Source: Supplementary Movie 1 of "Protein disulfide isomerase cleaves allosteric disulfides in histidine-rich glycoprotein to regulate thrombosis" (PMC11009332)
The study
The authors study histidine-rich glycoprotein (HRG), a plasma protein, and the enzyme protein disulfide isomerase in blood clotting, using biochemical assays and thrombosis models in mice.

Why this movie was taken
It follows HRG and platelets in living mice by intravital microscopy of cremaster muscle arterioles injured with a laser. Three panels, each a different vessel, show fluorescence over a grey transmitted-light image. All mice received Dylight-649 anti-CD42c (red, platelets). Left, '488-IgG': Alexa-488 irrelevant IgG, the background control for green. Middle, 'Veh': Alexa-488 anti-HRG (green, HRG) with vehicle. Right, 'Epti': Alexa-488 anti-HRG with eptifibatide, an antagonist of the platelet integrin αIIbβ3, infused before injury. Mice are adult males, wild type as far as the methods indicate. Playback is 16 times the recorded speed; no clock is printed. Scale bars 30 µm.

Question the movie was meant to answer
Do HRG and platelet signals at the vessel change after laser injury, when and where, and do they differ between the control IgG, vehicle and eptifibatide panels?

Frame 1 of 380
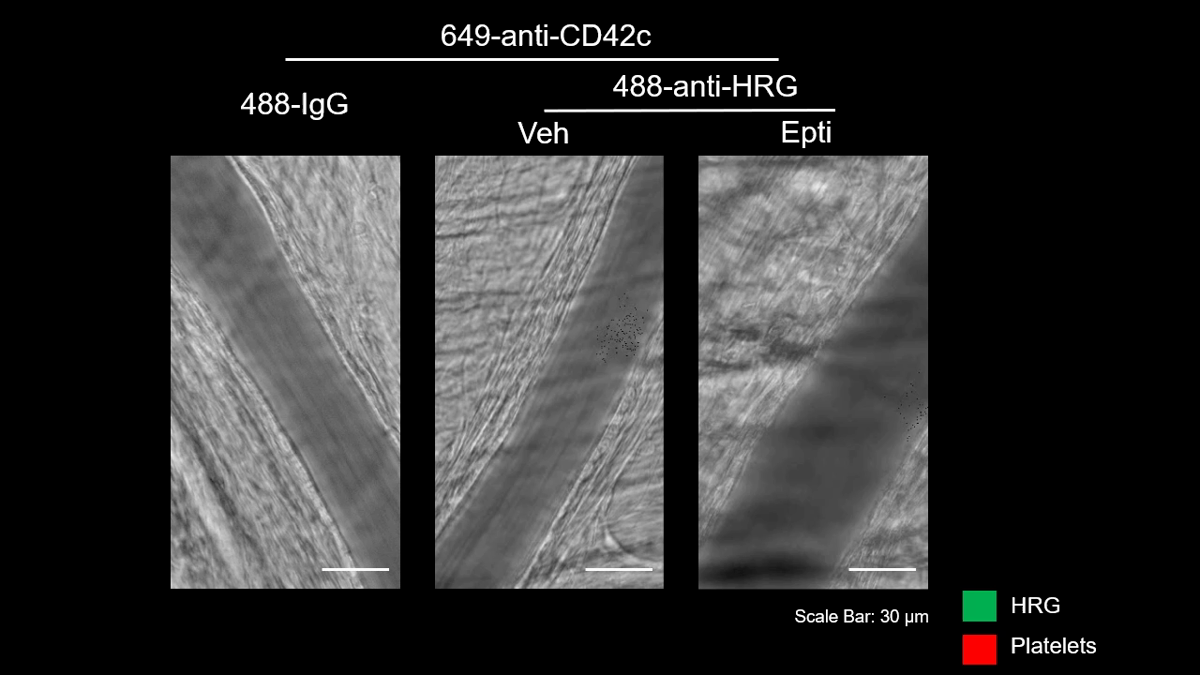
Three cremaster arterioles carry fast-flowing blood between walls of endothelium wrapped in smooth muscle, with striated muscle alongside. Packed red cells probably make each lumen a dark, smeared column, and no thrombus interrupts it. The IgG and vehicle lumens are roughly 35-40 µm wide and the eptifibatide lumen about 55 µm, so flow may differ between them.

Normally, intact endothelium keeps platelets quiescent. In this model, laser injury is known to activate endothelium and generate thrombin. Platelets then adhere, partly through the GPIb-IX-V complex that contains CD42c, and activated αIIbβ3 binds fibrinogen to link them into an aggregate. HRG circulates in plasma and is also stored in platelet α-granules (PMC6148461), so it could reach an injury from either source, or bind injured wall or fibrin.

Eptifibatide tests this by blocking αIIbβ3: HRG that still accumulates would not need a platelet aggregate, whereas HRG that fails to would depend on one. The irrelevant IgG shows how much antibody is trapped non-specifically.

For now, neither anti-CD42c nor the green-channel antibodies show any local accumulation, consistent with a baseline before thrombus growth. The dark specks near one wall in the vehicle and eptifibatide vessels look like isolated pixels from image processing, so I do not read them as platelets or as proof of injury.

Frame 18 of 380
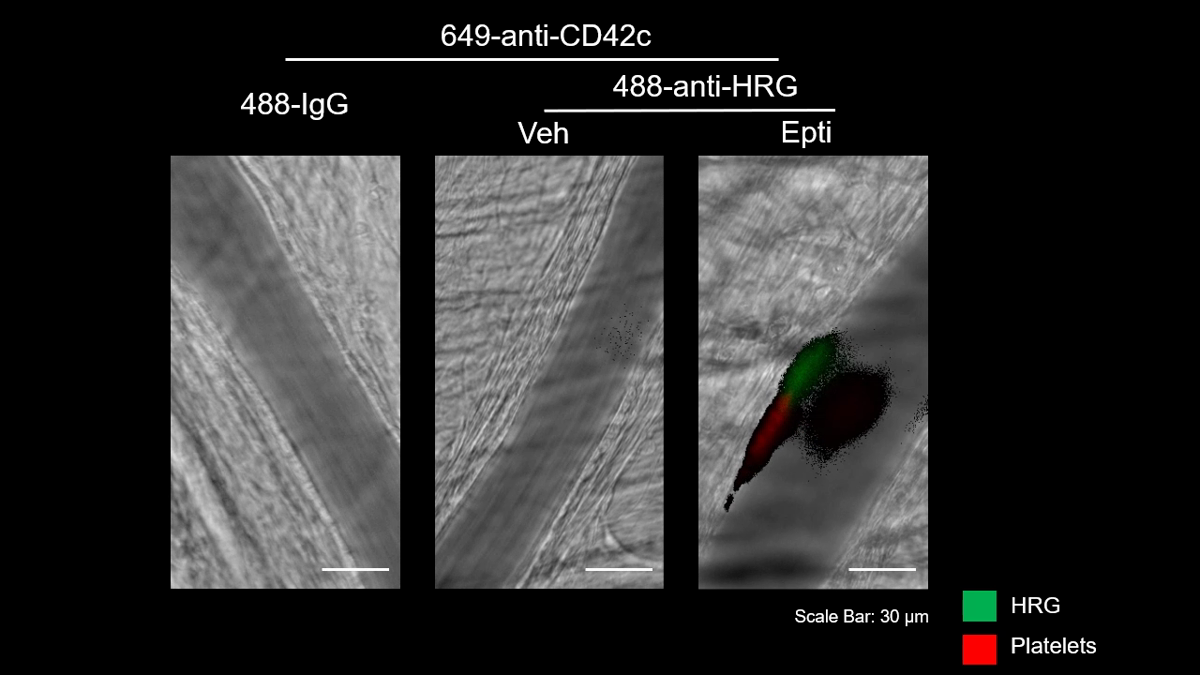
In the eptifibatide vessel, HRG and platelets begin depositing on one wall, probably at the injury. At frame 16 a weak HRG patch is already visible beside only specks of platelet signal. Over the next two frames both brighten strongly at the same place and form elongated patches end to end along the vessel axis. Growth at a fixed site argues against a passing embolus, and HRG reaching the wall at least as early as platelets suggests that it does not need an established aggregate. In earlier laser-injury work another plasma protein, vitronectin, also appeared on the wall before platelets (PMC5321760).

The platelet strip tapers to fragments at its far end, as if loosely held cells are being drawn off. A fainter platelet-channel patch deeper in the lumen grows alongside and may be out-of-focus platelets. Sparse near-threshold specks come and go along the opposite wall at frames 11-14, before the deposit; they are too dim to assign to either label.

The laser pulse itself is not visible, so the delay from injury is unknown. The IgG and vehicle vessels still show no accumulation; the vehicle specks merely flicker.

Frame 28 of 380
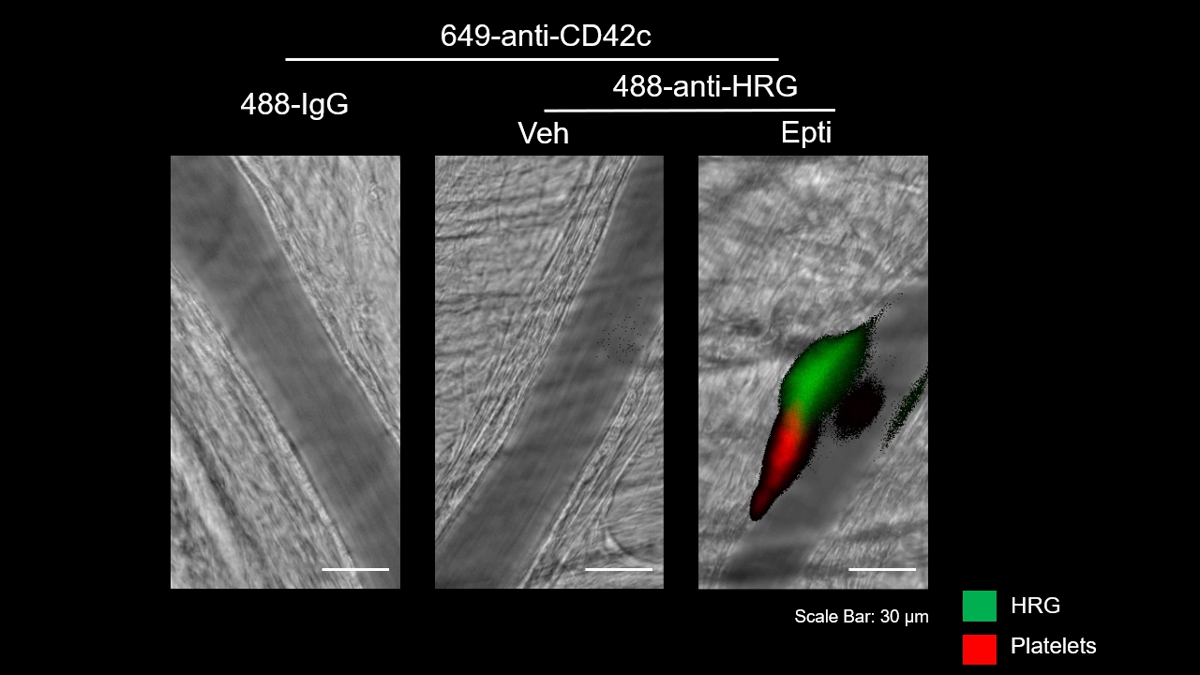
In the eptifibatide vessel, HRG is accumulating at a fixed site on the wall: its patch enlarges and its signal rises about fivefold, which favours deposition at an injury. Platelets hold the adjoining stretch, overlapping HRG mainly at the junction. Their signal brightens and extends a tail along the wall until about frame 21, which is then lost while the core remains. Platelets probably still adhere through GPIb without αIIbβ3, but the tail may be weakly linked cells shed by flow; its tip moves steadily away from HRG before it goes, so that end is probably downstream. The faint platelet-channel patch in the lumen first grows, spreading the same way until frame 20, then abruptly shrinks, perhaps for the same reason.

HRG can therefore build up where platelet signal is low, probably by binding injured wall or fibrin. In the same model, vitronectin also accumulates on the injured wall under eptifibatide (PMC5321760). A weak HRG streak becomes clear along the opposite wall, where only near-threshold specks flickered before. The lumen also narrows by roughly 10-15 µm downstream of the deposit, which suggests constriction, although a focus shift could contribute.

The IgG and vehicle vessels show no accumulation, so specificity and the effect of eptifibatide cannot yet be judged.

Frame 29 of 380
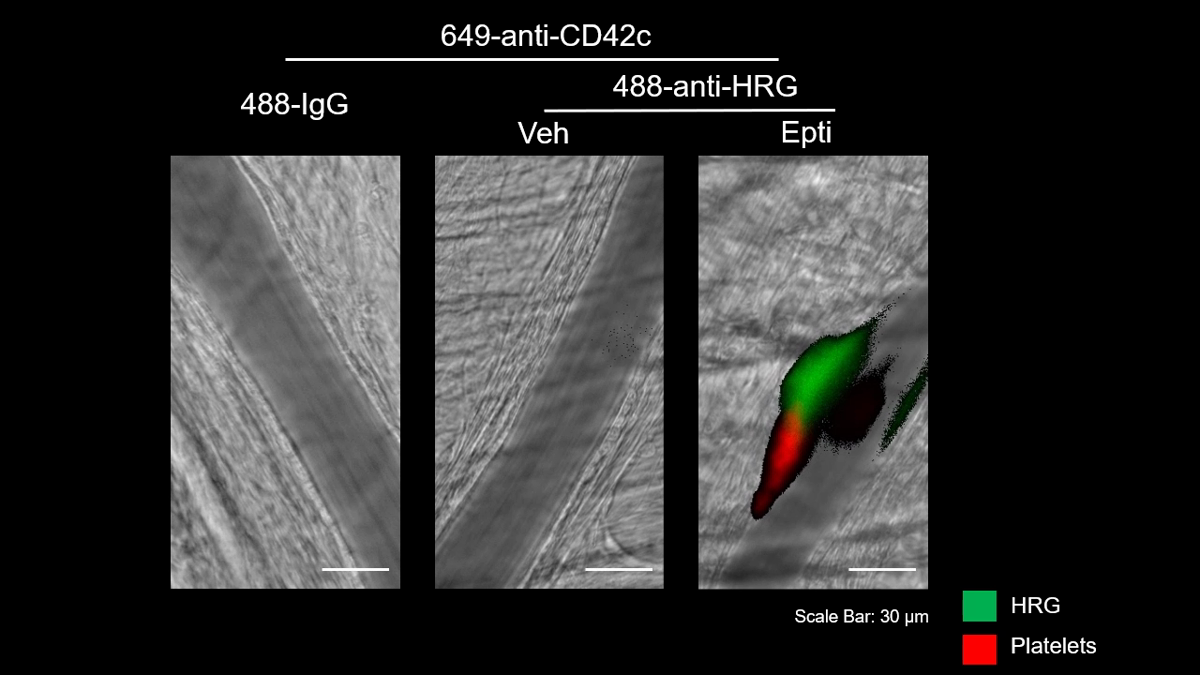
In the eptifibatide vessel, the main deposit is holding steady: HRG and platelets keep their adjoining stretches of wall, with little change in extent or brightness and overlap still confined to the junction. Both are therefore retained against flow over this short interval, although αIIbβ3 is blocked.

The faint platelet-channel patch in the lumen has widened again and now reaches toward the HRG-rich deposit, so the shrinkage I noted earlier was probably fluctuation rather than steady loss. Because it stays in one place, it may be loosely held platelets on a part of the wall outside the focal plane, exchanging with flow. It is so dim, though, that a small change near the display threshold could also alter its outline.

The HRG streak on the opposite wall persists and looks slightly more continuous, suggesting weak HRG binding there with no detectable platelet signal, although scattered or out-of-focus light remains possible. The IgG and vehicle vessels are unchanged.

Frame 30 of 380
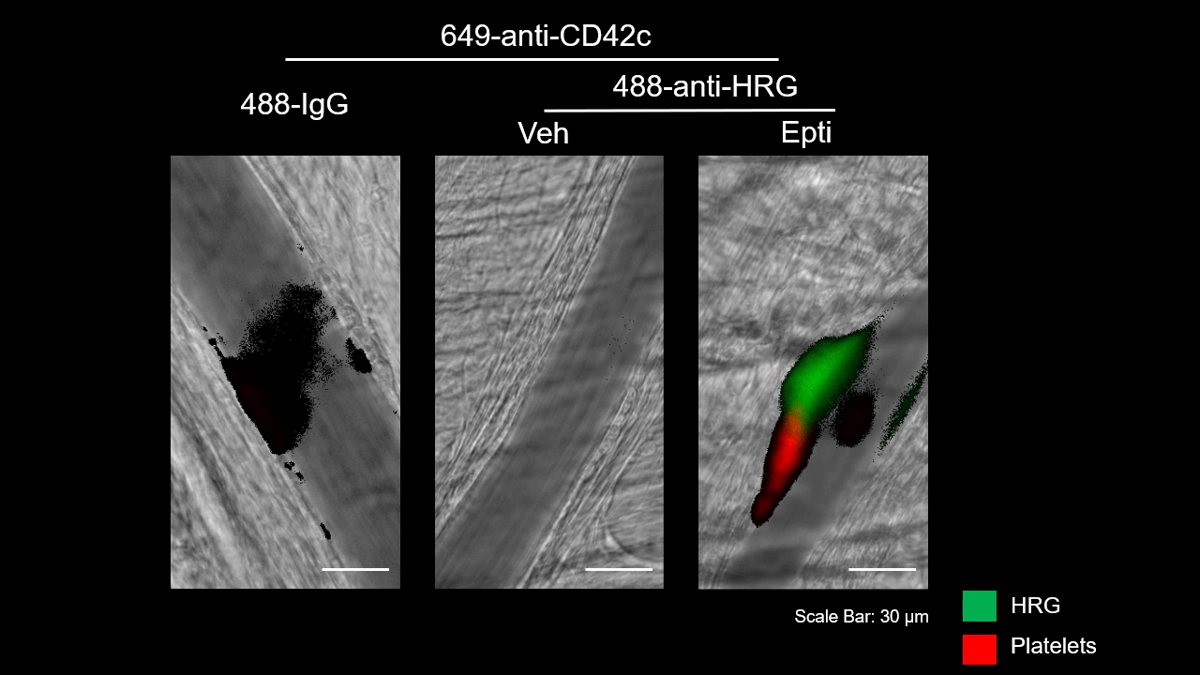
In the IgG vessel, platelets have probably begun collecting at an injury: a weak anti-CD42c signal, strongest against one wall, appears between consecutive frames. Most of the dark area reaching across the lumen is signal barely above the display threshold, so it should not be read as solid thrombus; it may be sparse or out-of-focus platelets, or scattered light. The wall and muscle texture shift at the same moment, and rounded profiles emerge along the opposite wall. Injury with tissue contraction could explain this, but so could a refocus or a cut in the recording, so the abruptness cannot be taken as a recruitment rate. No clear IgG signal accompanies the platelets, though the deposit is too faint to test non-specific trapping.

In the eptifibatide vessel, HRG and the main platelet deposit persist. The faint lumenal platelet patch shrinks again, supporting fluctuation near threshold or loosely held cells. The vehicle vessel still shows no accumulation.

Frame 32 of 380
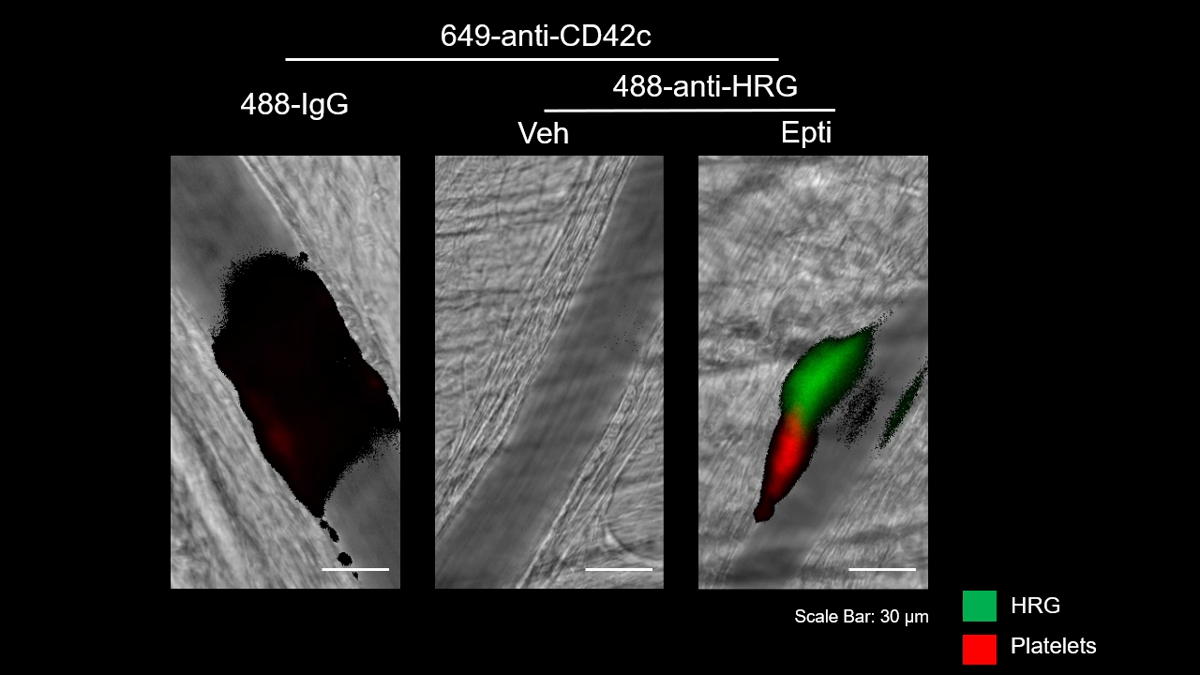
In the IgG vessel, platelets are now accumulating progressively: the anti-CD42c signal brightens and spreads in each successive frame, which favours real recruitment over the single refocus or cut I considered. The main focus hugs the wall where it began but slides along it, by roughly 15 µm in the last frame, so these platelets are rolling or being dragged by flow rather than firmly held. A second, weaker focus appears at the opposite wall. Continued adhesion and αIIbβ3-dependent cohesion, available here without eptifibatide, would probably drive this growth. Signal now spans the lumen, but most of it is barely above threshold and may include scattered light, so it does not establish occlusion. IgG still shows no visible trapping, although the platelet deposit remains weak.

In the eptifibatide vessel, HRG holds its position while the end of the platelet deposit farthest from it narrows to a small knob, possibly through loss of weakly held cells. The faint lumenal patch breaks into scattered pixels, more consistent with signal hovering at threshold than with a stable aggregate. The vehicle vessel is unchanged, so no treatment comparison is possible yet.

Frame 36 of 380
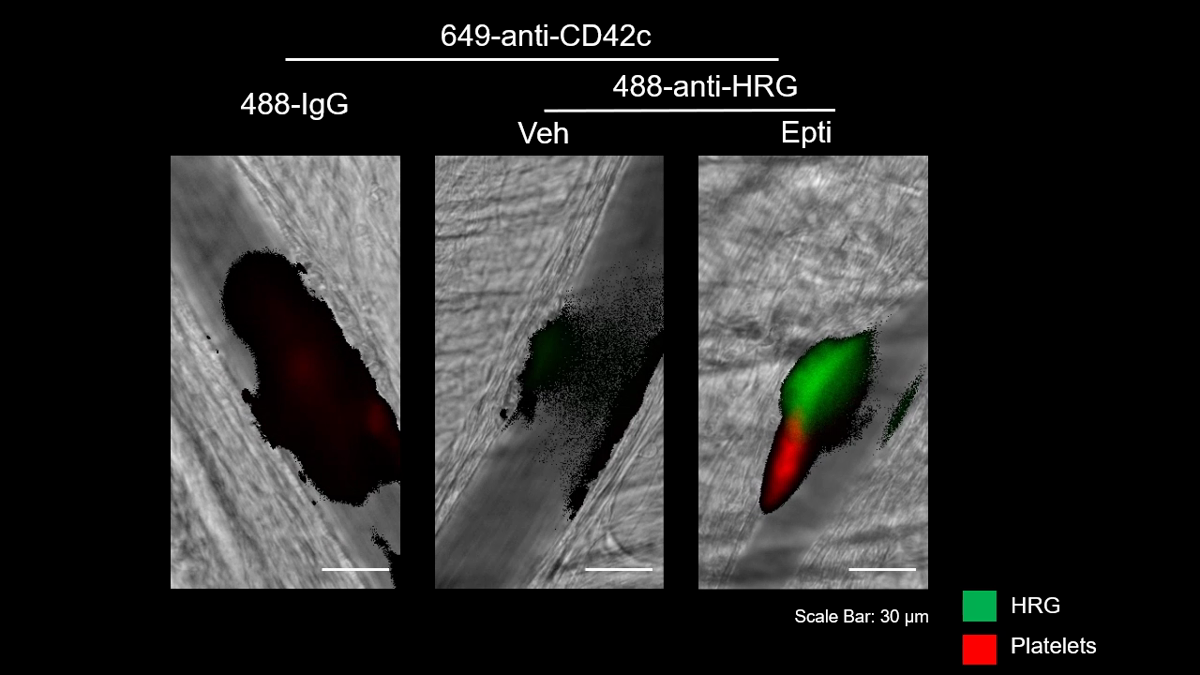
In the IgG vessel, platelets are now being shed as well as recruited. The wall-side platelet focus keeps sliding along the vessel in successive frames, trails out of view and is gone by the last, probably an embolus pulled off by flow before αIIbβ3-fibrinogen links had consolidated it. Its path gives the likely direction of flow. The focus at the opposite wall brightens and creeps the same way by about 17 µm, so it is only loosely held too. A new mid-lumen focus holds its position and is the better candidate for the retained thrombus. IgG still shows no trapping.

In the vehicle vessel, HRG appears within one frame as a weak patch on one wall, just as the wall texture shifts, probably marking injury. No distinct platelet signal accompanies it, so early HRG may bind injured wall or fibrin, although sparse platelets could fall below detection. The near-threshold haze across the lumen and opposite wall is uninterpretable.

In the eptifibatide vessel, the platelet knob is lost while the core and HRG remain; the faint lumenal signal now borders the HRG deposit.

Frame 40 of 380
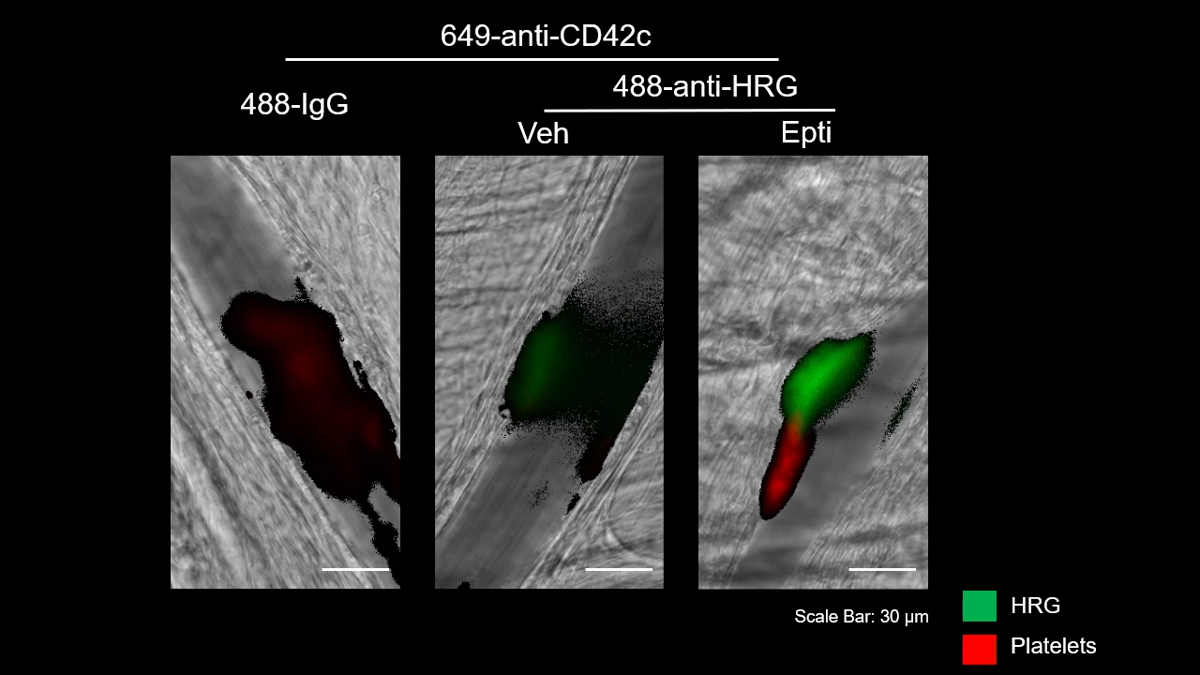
In the vehicle vessel, HRG is now building up while platelets come and go. The HRG patch stays on the same stretch of wall and brightens in every frame, with a weaker signal reaching across the lumen. Dim anti-CD42c tails extend along both walls and are longest midway through the interval. The tail beside HRG then disappears and the opposite one shortens to a remnant, so part of the opposite-wall haze I called uninterpretable was probably platelets. Even with αIIbβ3 available, these early platelets are probably too loosely linked to resist flow. HRG outlasting them fits binding to injured wall or fibrin, though undetected platelets could remain.

In the IgG vessel, platelets gather at the mid-lumen focus and a new neighbouring one near the wall, while the surrounding dim signal retreats, suggesting concentration into a smaller mass. IgG trapping is still undetectable.

In the eptifibatide vessel, another platelet tail forms and is lost, total platelet signal falls by about a quarter, and the faint lumenal signal nearly vanishes. HRG loses about 15% of its signal, mostly from its dim margin, while its bright part holds.

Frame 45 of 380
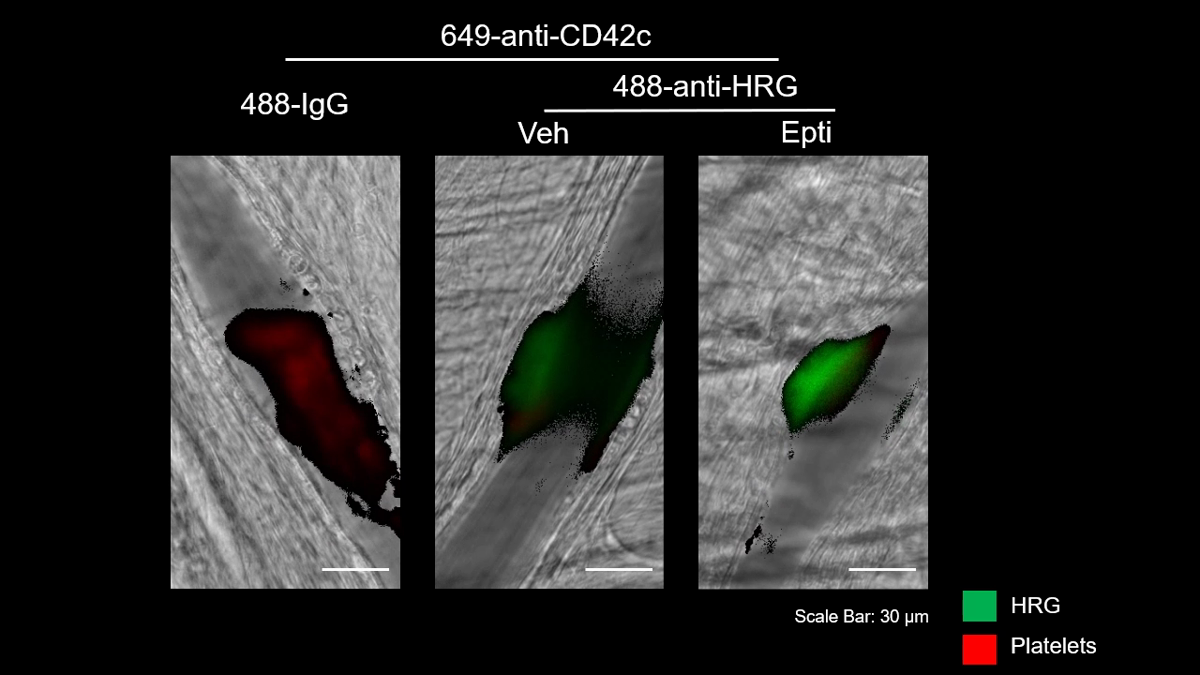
In the eptifibatide vessel, the platelet deposit detaches while HRG stays. Its free end repeatedly draws into a thin tail, the remainder shortens and dims, and by the last frame only near-threshold specks lie farther along the wall. The core I described as retained was therefore only temporary, as expected if αIIbβ3 blockade leaves platelets poorly linked to one another. HRG keeps most of its brightness without them, so its retention does not need that aggregate. New weak platelet signal borders HRG at its other end, so platelets still probably adhere.

In the vehicle vessel, HRG brightens and becomes clearer at the opposite wall, while a small platelet focus grows within the edge of the main HRG patch. Here HRG precedes detectable local platelets. A faint mid-lumen strand lengthens along the vessel, then vanishes, possibly shed platelets.

In the IgG vessel, platelets brighten as their dim margins retreat, suggesting consolidation, probably through αIIbβ3. IgG still shows no visible trapping.

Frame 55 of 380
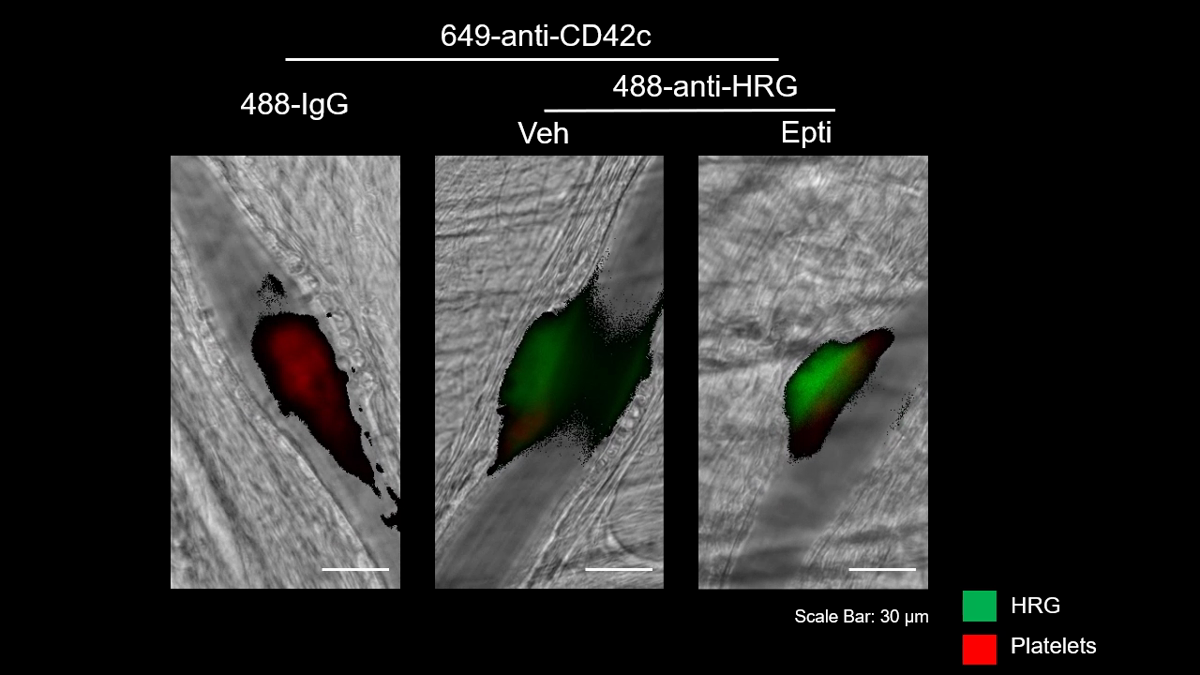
Platelets are returning to the injury in the eptifibatide vessel. Anti-CD42c signal now lines the lumenal face of the HRG deposit and extends past it at the end from which the earlier aggregate broke away. Adhesion therefore continues despite αIIbβ3 blockade, probably through GPIb and other receptors, so the earlier loss reflects poor retention rather than failed recruitment. HRG stays on the wall, but its bright area has drawn back a little from that end; some HRG may have been lost, or tissue movement may contribute.

In the vehicle vessel, HRG brightens by about 15% while the small platelet focus at its edge brightens and lengthens along the wall. The platelet remnant on the opposite wall extends briefly, then is lost, so for now only the focus beside HRG remains.

In the IgG vessel, the platelet mass narrows and its brightest signal gathers at one end, while the other end tapers and breaks into fragments. This fits consolidation of a core with shedding of loose platelets. IgG trapping remains undetectable even in this brighter thrombus.

